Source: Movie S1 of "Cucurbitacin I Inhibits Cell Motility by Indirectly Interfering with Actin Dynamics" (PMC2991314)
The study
The authors apply cucurbitacin I, a plant triterpenoid, to cultured mammalian cells and Dictyostelium amoebae, film the cells, and examine cell movement and actin; they also test the compound on purified actin.

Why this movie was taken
It is the wound-closure experiment. MDCK cells (dog kidney epithelial line) stably expressing mCherry fused to human beta-actin were grown to confluence on a Bioptechs dish, and a single scratch was made with a pipet tip. The single greyscale panel shows mCherry-actin by time-lapse fluorescence microscopy at 37°C; brightness reports labelled actin, which can be monomer or filament. The dark area is the open wound, with the cell sheet at its sides. One frame every 5 min: 5 h without compound, then 19 h after changing to medium with 200 nM cucurbitacin I. A label at the top gives the condition; the clock at the bottom (h:min) runs from 00:00 to 24:00. No scale bar is given.

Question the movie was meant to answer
How do the wound edge and the actin in the cells behave before and after the compound is added?

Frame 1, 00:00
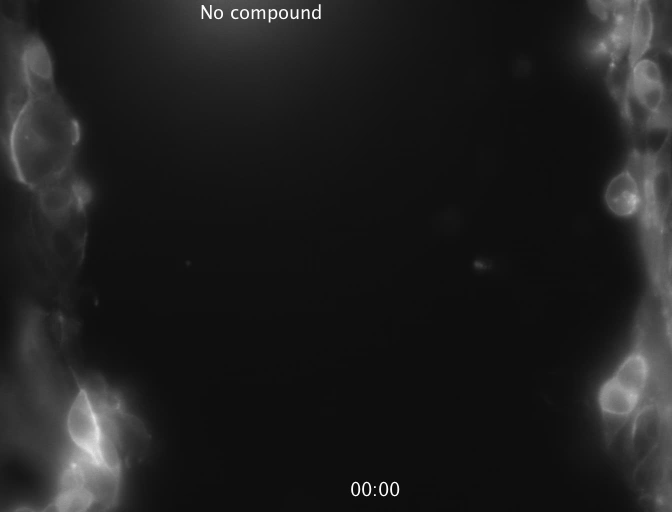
MDCK cells normally form a tight epithelial sheet, joined by cadherin junctions that are backed by a belt of actin filaments. Scratching takes away the neighbours on one side, and in such epithelia the freed margin cells usually respond by polymerising branched actin at the front. This pushes flat lamellipodia onto the bare substrate, while adhesions and myosin pull the cell bodies and the followers behind them. Closure therefore depends on actin continually assembling, disassembling and recycling its monomers. The experiment first records that migration undisturbed, then asks whether cucurbitacin I alters the advance, the actin organisation, or both.

At time zero the sheet has been cut but has barely begun to respond. Two ragged margins face a wide cell-free gap, and several margin cells are rounded or heaped up, probably because the pipet tip tore them from their neighbours and the substrate. mCherry-actin outlines their cortex and cell-cell contacts, and in the paired cells on the right margin the rim stands out from a dimmer interior, where diffuse signal probably includes much monomer. Broad lamellipodia are not yet evident; only a faint, thin fringe beside the bright cells low on the left margin may be early spreading. Brightness also varies between cells, probably through unequal expression and thickness, so it cannot be read directly as filament content.

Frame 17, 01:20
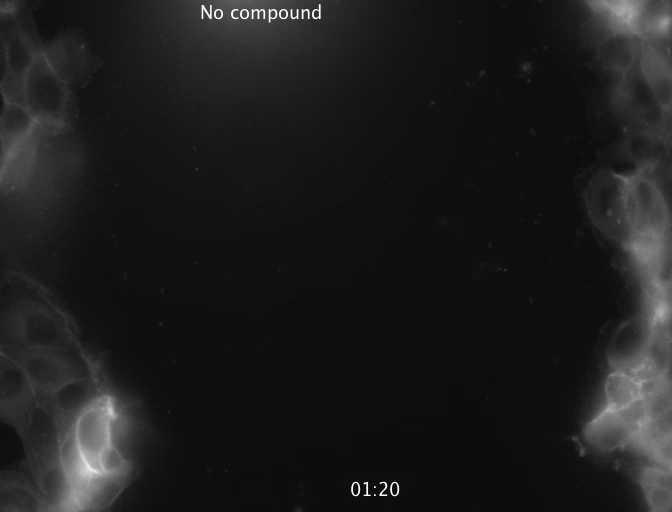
The margin cells are spreading onto bare substrate, but the wound has scarcely narrowed. The abrupt change between 00:55 and 01:00 is largely a refocus down to the substrate, so it cannot be used to time the spreading. For the first 55 minutes mainly the upper parts of heaped, rounded cells were in view, which means the earlier note's lack of broad lamellipodia may have reflected focus rather than a delayed response.

At the lower plane, flat polygonal cells hold together behind the margin, with actin at their contacts and dark nuclei. Cells on the right margin carry thin, beaded fringes facing the gap, probably lamellipodia built from branched actin. Between 01:00 and 01:20, at similar focus, the cell just above the bright right-hand cluster keeps a ragged, changing rim ahead of a dark nucleus that comes into view, so its front is probably ruffling rather than extending as one smooth sheet. On the left, a thin actin line follows the free edge across several cells, possibly a contractile cable that coordinates them, or simply their aligned cortices.

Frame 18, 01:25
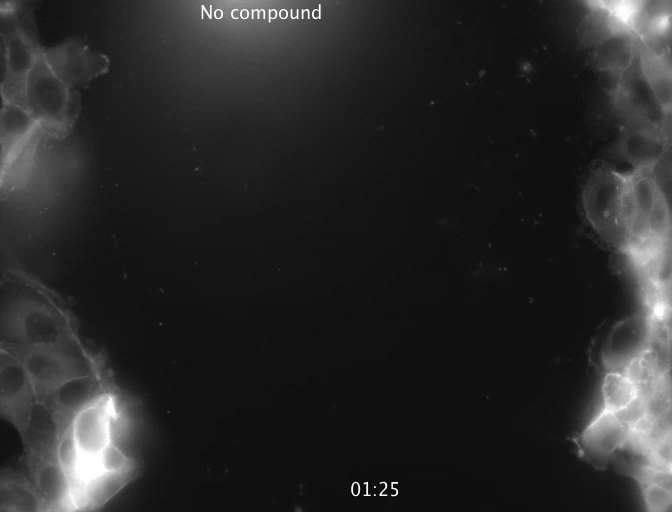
The margin cells are holding thin, actin-edged lamellipodia over the bare substrate, while the cell bodies and the wound width hardly change in these five minutes. Signal rises almost everywhere at once and edges sharpen, so this step is mostly a change of exposure and focus, not a burst of actin assembly.

The clearer view shows the broken, uneven rim of the cell above the bright right-hand cluster standing well ahead of its rounded body. It is probably a ruffling lamellipodium, where branched actin polymerises and parts of the edge lift. On the left, small fringes lie beyond the continuous actin line, so protrusion and a possible contractile cable may coexist along one margin. The upper left cell now shows a pointed protrusion with an actin-rich tip; it may have extended slightly, but the sharper view prevents a reliable rate.

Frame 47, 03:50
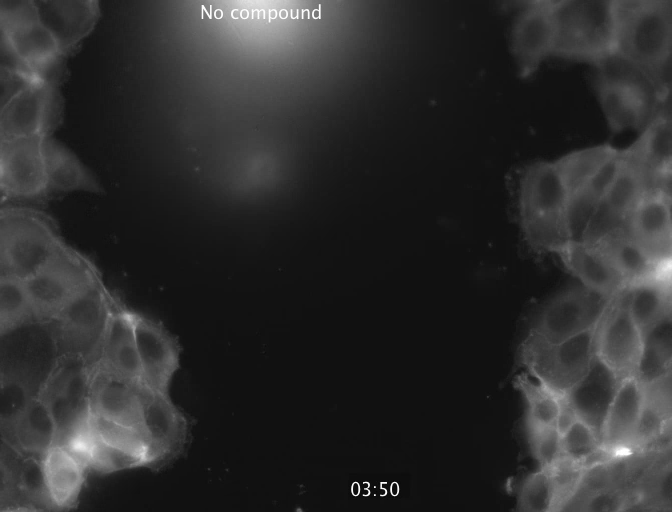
The sheet is now closing the wound by collective migration: both margins advance, and the gap narrows by roughly a quarter near the lower left lobe. The right margin gains ground at a fairly steady pace, and its cells stay joined along actin-lined contacts while followers move up behind. The ruffled fringes persist ahead of the leading cells as they move, so lamellipodial actin assembly probably drives the advance, with adhesion and myosin bringing the bodies forward.

The heaped, bright cells spread into flat polygons with clear nuclei; their dimming probably reflects thinning, plus softer focus late on, rather than loss of filaments. On the right, spreading neighbours enclose a small patch of bare substrate, which then shrinks.

The upper left cells move along the margin as well as into the gap, nearly meeting the lower group. The actin line there persists as its edge advances, compatible with a cable but not evidence that it contracts. This is the untreated baseline for the compound.

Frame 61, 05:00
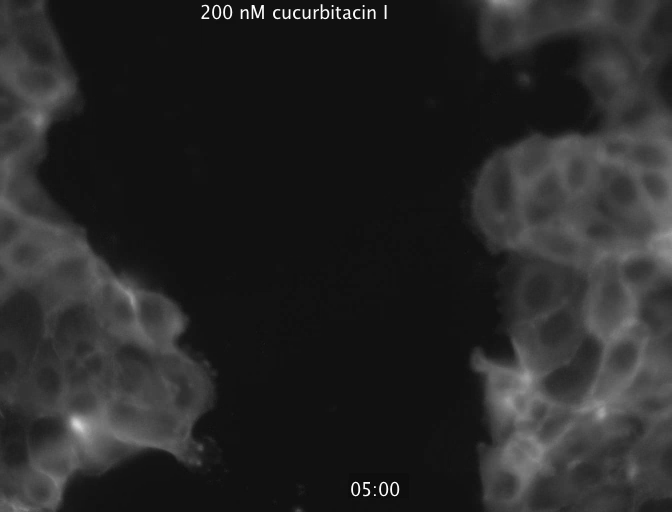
Still untreated for nearly all of this interval, the sheet keeps closing the wound: both margins advance and the gap across the lower left lobe narrows by about another fifth by 05:00. Up to 04:50 the leading cells carry ruffled lamellipodia, and on the right a finger-like, actin-rich protrusion extends from the cluster of small cells, whose enclosed bare patch closes early on. Neighbours mostly stay joined while they change shape, so the adhesive sheet is moving as a unit. The exception is just behind that finger, where its cell parts from the neighbour above and a bare notch opens by 04:55, probably as tension outpulls the contact.

On the upper left, the two cell groups meet by about 04:25. The pointed protrusion is lost, and the local edge falls back and smooths into a concave margin. New cell-cell contact probably suppressed protrusion there while cortical tension straightened the edge.

The frame at 05:00 is the first in cucurbitacin I. Fine ruffles and contacts look blurred, but focus softened with the medium change, so this is not yet evidence of actin loss or an arrest.

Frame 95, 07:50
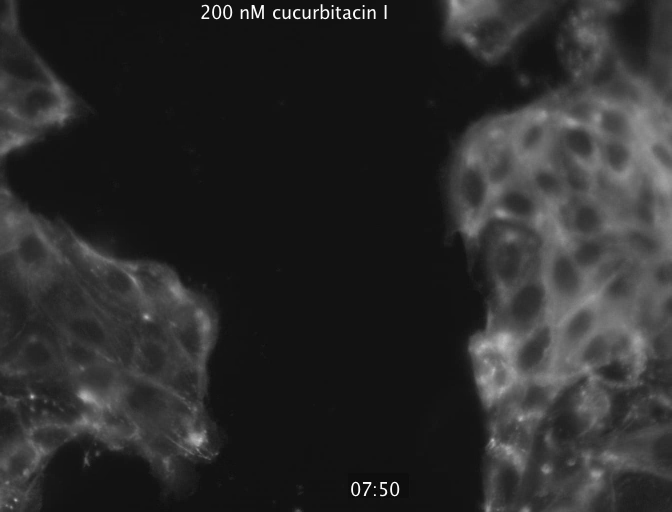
In cucurbitacin I the sheet loses protrusion first and gathers its actin into clumps later. From about 05:15 the lower stretches of both margins stand still, so the gap there, which lost about a fifth in the preceding 70 minutes, hardly narrows in nearly three hours. By 05:15 the left lobe's broad, rounded fringe has gone and its lower front is pulling back into a concave, actin-lined arc. On the right, the finger-like protrusion folds and is withdrawn by about 06:20. Contacts are sharp again at 05:15, so the blur at 05:00 was focus and the actin network was still present. Contraction apparently continues while protrusion fails, although the medium change itself could contribute.

Movement does not stop everywhere: the upper right lobe keeps a thin fringe and spreads at roughly a fifth of its former speed. The upper left concavity retracts further, though this began before treatment.

Only from about 06:30–06:55 do bright actin spots become distinct in the small right margin cells, then at upper right and lower left; they strengthen by 07:20. They follow the stall by more than an hour, so visible clumps are unlikely to have started it by using up monomer; altered signalling, or aggregates too small to see, could have. Filament-like lines still cross the left lobe, so actin is reorganising rather than vanishing.

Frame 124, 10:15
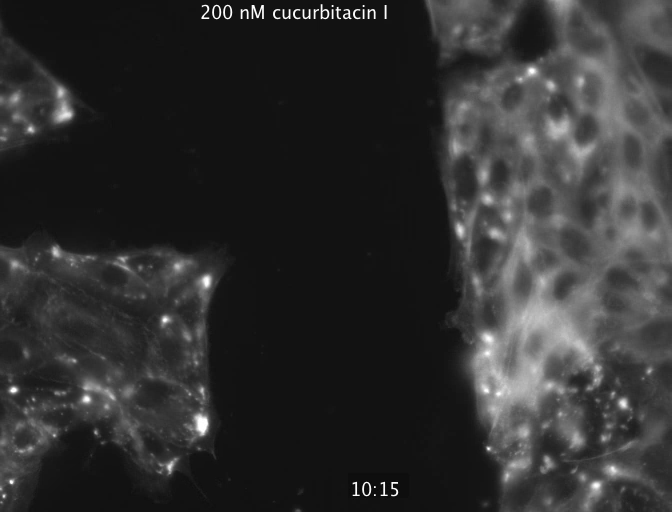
The cells are concentrating actin into larger, brighter clumps, and the lower left lobe no longer closes the wound, although the sheet has not frozen. Small spots become conspicuous clumps through 09:00–09:50, beside nuclei, near contacts and at the corners of the left lobe. Actin may be entering stable aggregates faster than it leaves, or existing spots may be merging. Fine filament-like lines remain, so the network is not wholly collapsed.

The left side behaves like a sheet under tension. The concavity between the upper left cells and the lobe deepens until, by about 08:25, bare substrate separates the two groups within the field. The inner part of the lobe's upper border withdraws while the part near its upper corner moves outward, leaving the border nearly straight, and the front stays concave between two pointed corners, the lower one trailing thin, probable retraction fibres. This supports persistent contractility outlasting effective protrusion. The lower right margin also recedes slightly.

The upper right cells instead spread along the margin, narrowing the bare patch below their neighbours and straightening the edge. A few small fringes persist, so residual protrusion or pulling between cells may drive this; the cells can still move without gaining much ground across the wound.

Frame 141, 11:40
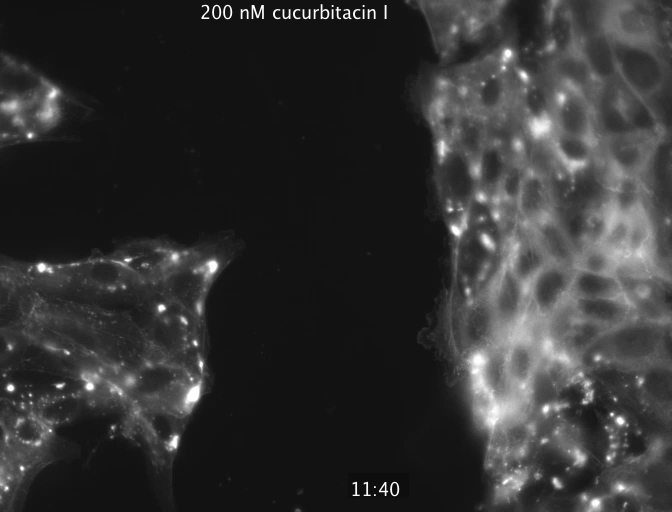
The right side of the sheet still creeps into the wound despite cucurbitacin I, so directed migration is weakened rather than abolished. Its upper margin advances slightly, carrying joined followers with it. Near the middle, a ruffled fringe grows steadily ahead of the actin-lined edge, and another appears at the upper right from about 11:00. Local lamellipodia therefore probably still receive enough polymerisable actin, or recycle it locally.

The left lobe keeps pivoting, with its front as a whole not advancing. The inner part of its upper border withdraws further, while the border nearer the wound moves outward and the upper corner extends behind a thin ruffle. Its lower corner draws back while a thin, broad tail stretches from it, probably because contraction outpaces detachment.

The large clumps persist throughout and move with their cells, keeping their places beside nuclei and at corners. Such stability fits slow actin turnover in aggregates, but whole-clump brightness cannot show exchange. Thin filament-like lines and cell contacts also remain, so clumped and working actin coexist.

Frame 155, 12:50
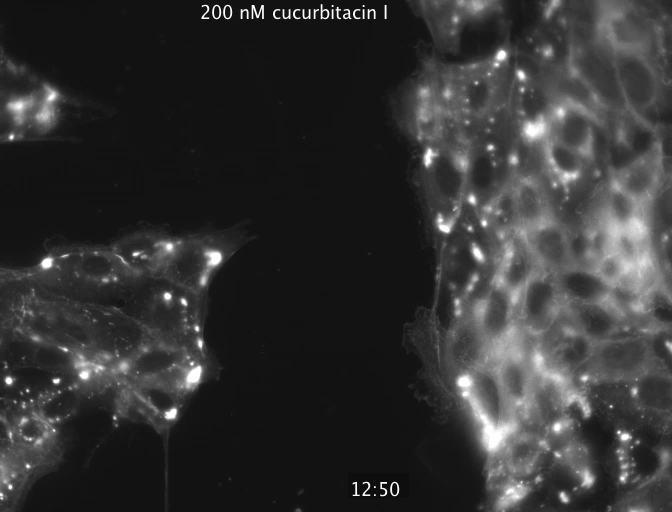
Under cucurbitacin I the cells can still build lamellipodia and move the sheet, though slowly. The ruffled fringe midway along the right margin broadens ahead of its actin-lined edge, and another widens at the upper right. Cell bodies and joined followers shift forward behind them, so this is real advance and not just membrane spreading. Some actin polymerisation must persist, probably fed by monomer still outside the clumps.

The left lobe stops withdrawing along its upper border, where thin fringes edge outward and the upper corner extends slightly. The lower corner keeps pulling back, and its broad tail narrows steadily to one taut thread, as expected when contraction draws in a body still anchored by a remaining adhesion.

In the lower right margin cluster, diffuse actin resolves into a bright bar joining two clumps from about 12:05. This may be bundling under tension, or the cell edge becoming thicker or better focused. The other large clumps ride along with their cells, so they do not by themselves block migration.

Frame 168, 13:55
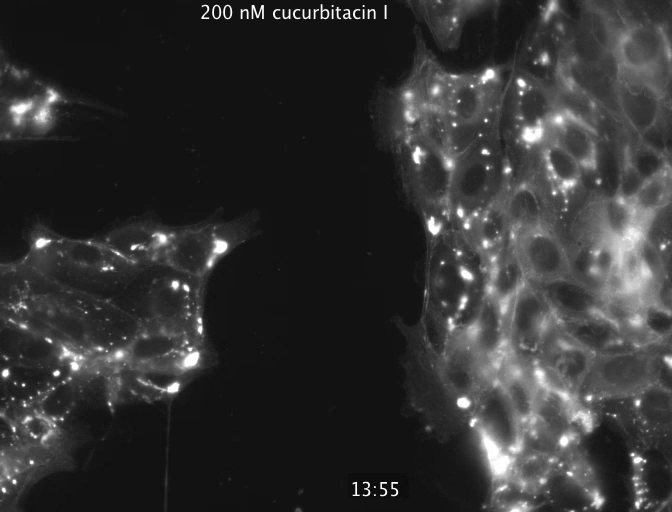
The sheet is still migrating slowly in cucurbitacin I, but its two sides move in different directions. The right margin keeps creeping into the wound. Its upper fringe, nuclei and clumps shift forward together, so whole cells are advancing. Midway down, the actin line behind the ruffled fringe opens into a loop around a dark area and its lower part fades from about 13:20. The fringe becomes smoother and fuller, probably as cytoplasm flows into it and a former contractile edge is remodelled.

The left lobe moves mainly along the wound: its upper border and corner advance while its lower corner follows, still stretching the thin thread. Its concave front barely gains ground, so protrusion and rear traction are coupled but not aimed at closure.

In the lower right cluster, the bar and its upper clump separate by about 13:35, so the link was temporary. Elsewhere the large clumps endure and travel with their cells, consistent with slow turnover alongside a working actin pool.

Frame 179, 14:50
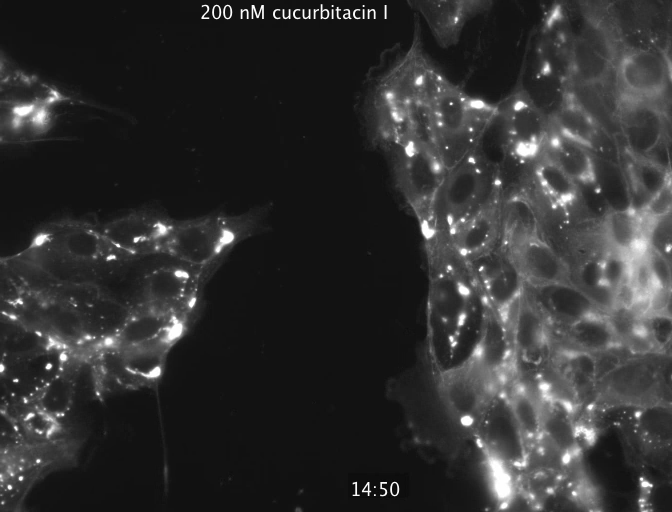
In cucurbitacin I the margin cells still couple protrusion to contraction, but part of the movement now opens space instead of closing it. The upper right cells carry nuclei and clumps into the wound behind a fringe that becomes strongly ruffled by 14:50, so lamellipodial assembly persists. Behind them, their upper border sags inward from about 14:15, enlarging the bare patch there. The clump on that border changes from round to bar-like as the edge becomes concave, probably through compaction or stretching under tension. A slit beside these cells widens into a dark oval, perhaps a strained contact opening, though a thin cell region could look similar.

The left lobe's lower corner withdraws faster than its upper corner extends, turning the concave front into a straighter diagonal. The thread behind that corner starts to give way: its far end comes into view at about 14:35 and slides slowly toward the cell, with a brighter bead just ahead of it, so its last adhesion has probably begun to slip.

Midway down the right margin, the loop narrows and a clear actin rim now borders an oval cell, so the last note's idea that this edge was being dismantled looks too strong. The fringe below loses its upper point and spreads lower down.

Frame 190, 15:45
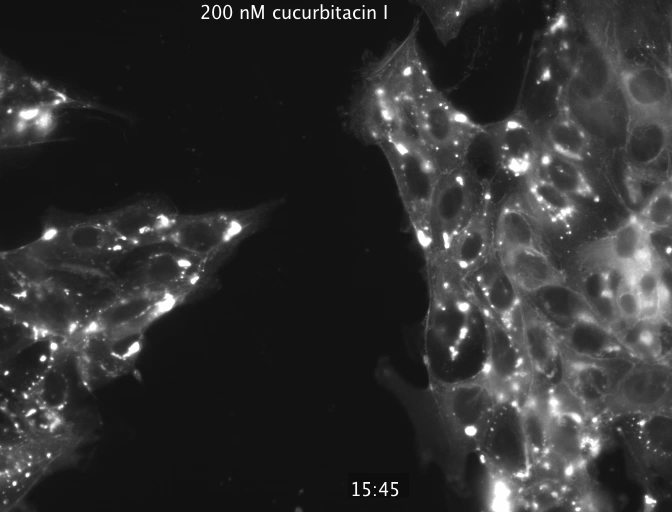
The left lobe reels in its trailing thread, whose lower end had already begun to slip. From 15:00 to 15:35 the thread shortens at a nearly constant rate, its bead moving with the free end, and only a small stub remains by 15:45. A purely elastic recoil would take seconds, so the cell is probably reabsorbing membrane and actin gradually, or the tip is slipping between weak adhesions. The lower corner and its clump move up as the thin upper tip extends, so contraction and detachment still work in cucurbitacin I.

The upper right cells creep farther into the wound with their clumps. Behind them, the border sags and the bare patch grows, as followers shift away from it. The dark oval rounds up without joining that patch and stays slightly grey, which favours a thin or weakly labelled cell over the torn contact suggested earlier.

Midway down the right margin, the oval cell broadens. The fringe below loses its ruffles and becomes concave, keeping one extended point, probably because protrusion has narrowed to that site while neighbouring membrane is drawn back.

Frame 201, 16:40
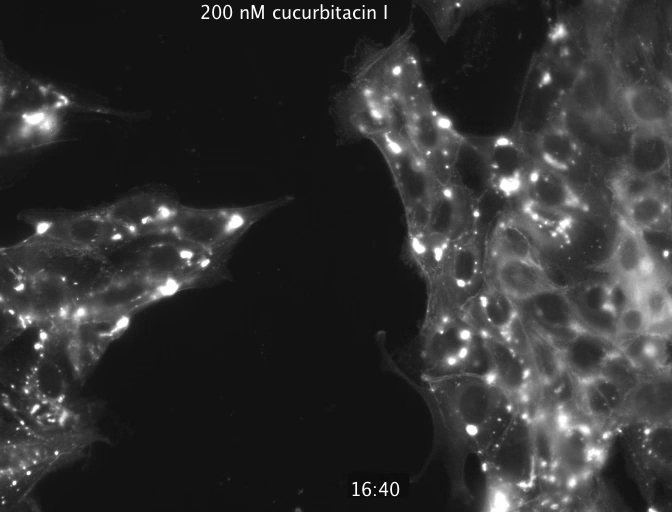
In cucurbitacin I the sheet keeps gaining ground in places and losing it in others, so motility persists but does not add up to closure. The upper right cells carry their clumps farther into the wound behind a broader, ruffled lamellipodium, showing that branched actin can still assemble there. Their rear border keeps drawing inward and the bare patch behind them widens.

Midway down the right margin, the fringe is withdrawn over the interval, leaving a concave crescent with a thin, knobbed upper point and a fine lower tail, probably where adhesions still hold. The oval cell above reverses its earlier broadening: its body shortens, its chain of clumps gathers into fewer, rounder ones, and a small fringe appears at its free edge.

The left lobe loses its leftover stub and narrows as its lower clump moves toward the upper tip. Below it, neighbouring cells extend ruffles toward the wound. Contraction and local protrusion thus both persist, but are probably poorly coordinated along the margin.

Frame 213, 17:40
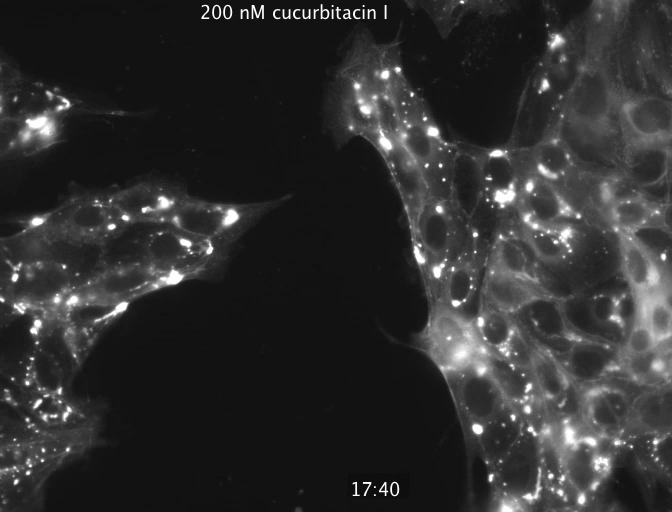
The strongest change in this hour of cucurbitacin I is a contraction midway down the right margin. The oval cell there keeps compacting: its separate clumps converge by 17:00, then blur into a broad glow from about 17:10 while neighbouring cells stay sharp. The cell has probably thickened and lifted its clumps out of focus, so the glow is not evidence of clump disassembly or new actin. A nucleus-like dark oval reappears by 17:40, making mitotic rounding less likely, though early extrusion remains possible.

Below it, the crescent loses its fine lower tail, and its knobbed point shrinks to a faint spike as the front tightens into a smooth, actin-lined arc. This suggests tension after the remaining adhesions let go.

The upper right cells still extend a broad lamellipodium, now more along the wound than across it, and carry their clumps forward as their rear border follows. The left lobe barely advances, but its lower border smooths into a concave edge. Contractility therefore persists alongside only local protrusion.

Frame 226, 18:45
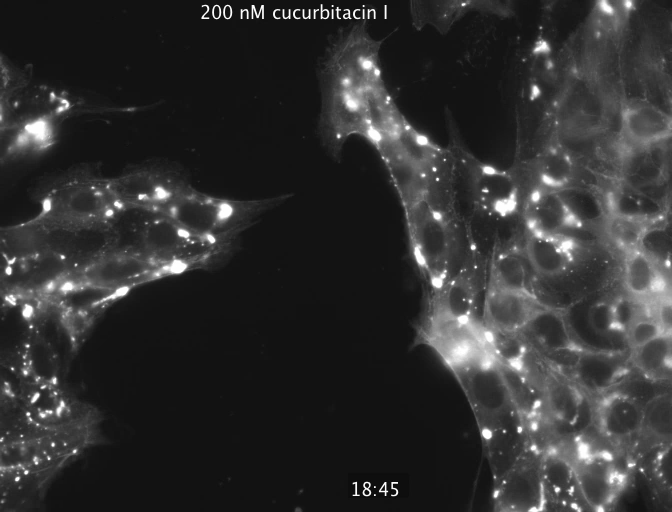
In cucurbitacin I the margin midway down the right side changes from being pulled in to pushing out at one spot, showing that lamellipodia can still start afresh about 13 h into treatment. The faint spike beside the compacted, glowing cell withdraws to a short point. In the notch just above it, a small rounded bulge appears by 18:00, becomes a ragged fringe by 18:10 and fills the notch by 18:25. Actin polymerisation there probably draws on a local pool outside the clumps. The glowing cell stays wedged in the sheet, so extrusion gains no support.

Just below, the smooth actin-lined arc retreats, carrying its clump inward, as expected of tension without opposing protrusion.

The upper right cells creep forward, some of their clumps blurring as the cells perhaps thicken. Their rear border sags further, but a narrow tongue grows from it into the bare patch, apparently from the thin, dark cell. Its tip advances over bare substrate from 18:00 to 18:45, so it is a new protrusion and not merely a fibre left by the receding edge. The left lobe widens its upper fringes while its tip gains nothing, so spreading again misses the wound.

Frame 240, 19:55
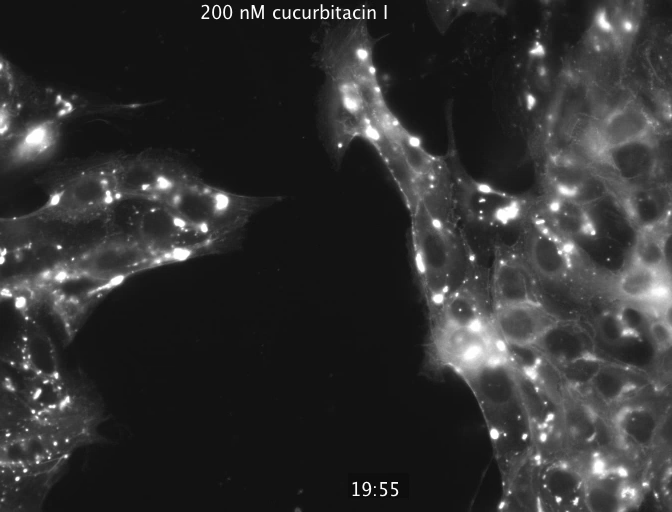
After nearly 15 h in cucurbitacin I, the sheet is still reshaping itself, mainly by drawing its internal bare patch wider. The upper right cells elongate into a narrower strand while their rear border draws farther inward. The narrow tongue there lengthens at both ends: its tip moves on across the substrate while its base recedes by a similar amount. Local protrusion is therefore continuing at the tip as tension pulls the parent edge the other way.

Deeper in the sheet, two dark areas merge by about 19:20 and enlarge among the small clump-rich cells. They stay brighter than the bare patch and contain faint specks, which favours a thin or weakly labelled cell, though light scattered from bright neighbours could disguise a strained opening. Nearby cells brighten diffusely, probably through crowding or thickening.

Midway down the right margin, a ragged fringe overtakes the short spike from about 19:20 and wraps the glowing cell's front, without net gain. Distinct clumps reappear within the glow, so they had been blurred, not dissolved. The arc below keeps retreating, and the left lobe's tip and lower border draw back slightly: local actin assembly still loses to tension.

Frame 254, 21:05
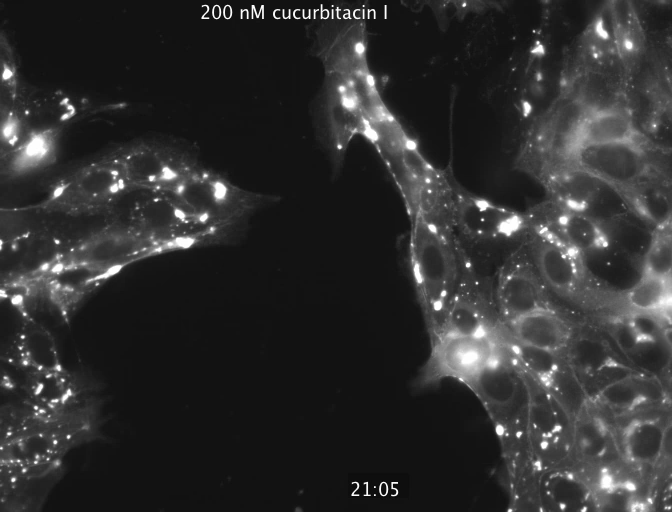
After about 16 h in cucurbitacin I, the sheet still turns local protrusion into shape change without closing the wound. Midway down the right margin, the ragged fringe gathers from about 20:20 into a small pointed protrusion extending obliquely from the glowing cell. Its body shifts slightly that way and its clumps draw closer to one central mass, while the arc below tightens into a hook. Actin assembly and adhesion probably hold this corner as tension pulls the neighbouring edge inward.

Just behind, several nuclei shift deeper into the sheet, so followers are not backing the front. The dark area among them enlarges further.

The upper right strand's rear border keeps drawing in. The tongue from that border thins to a shaft with a slightly wider tip, which pushes on until about 20:45 and then holds, so it both protrudes and is stretched. Cells across the bare patch now spread a thin edge into it, so the patch is being reshaped and not only opened.

The left lobe shifts along the wound with its clumps while its tip stays put, and its lower corner pulls back, leaving faint threads.

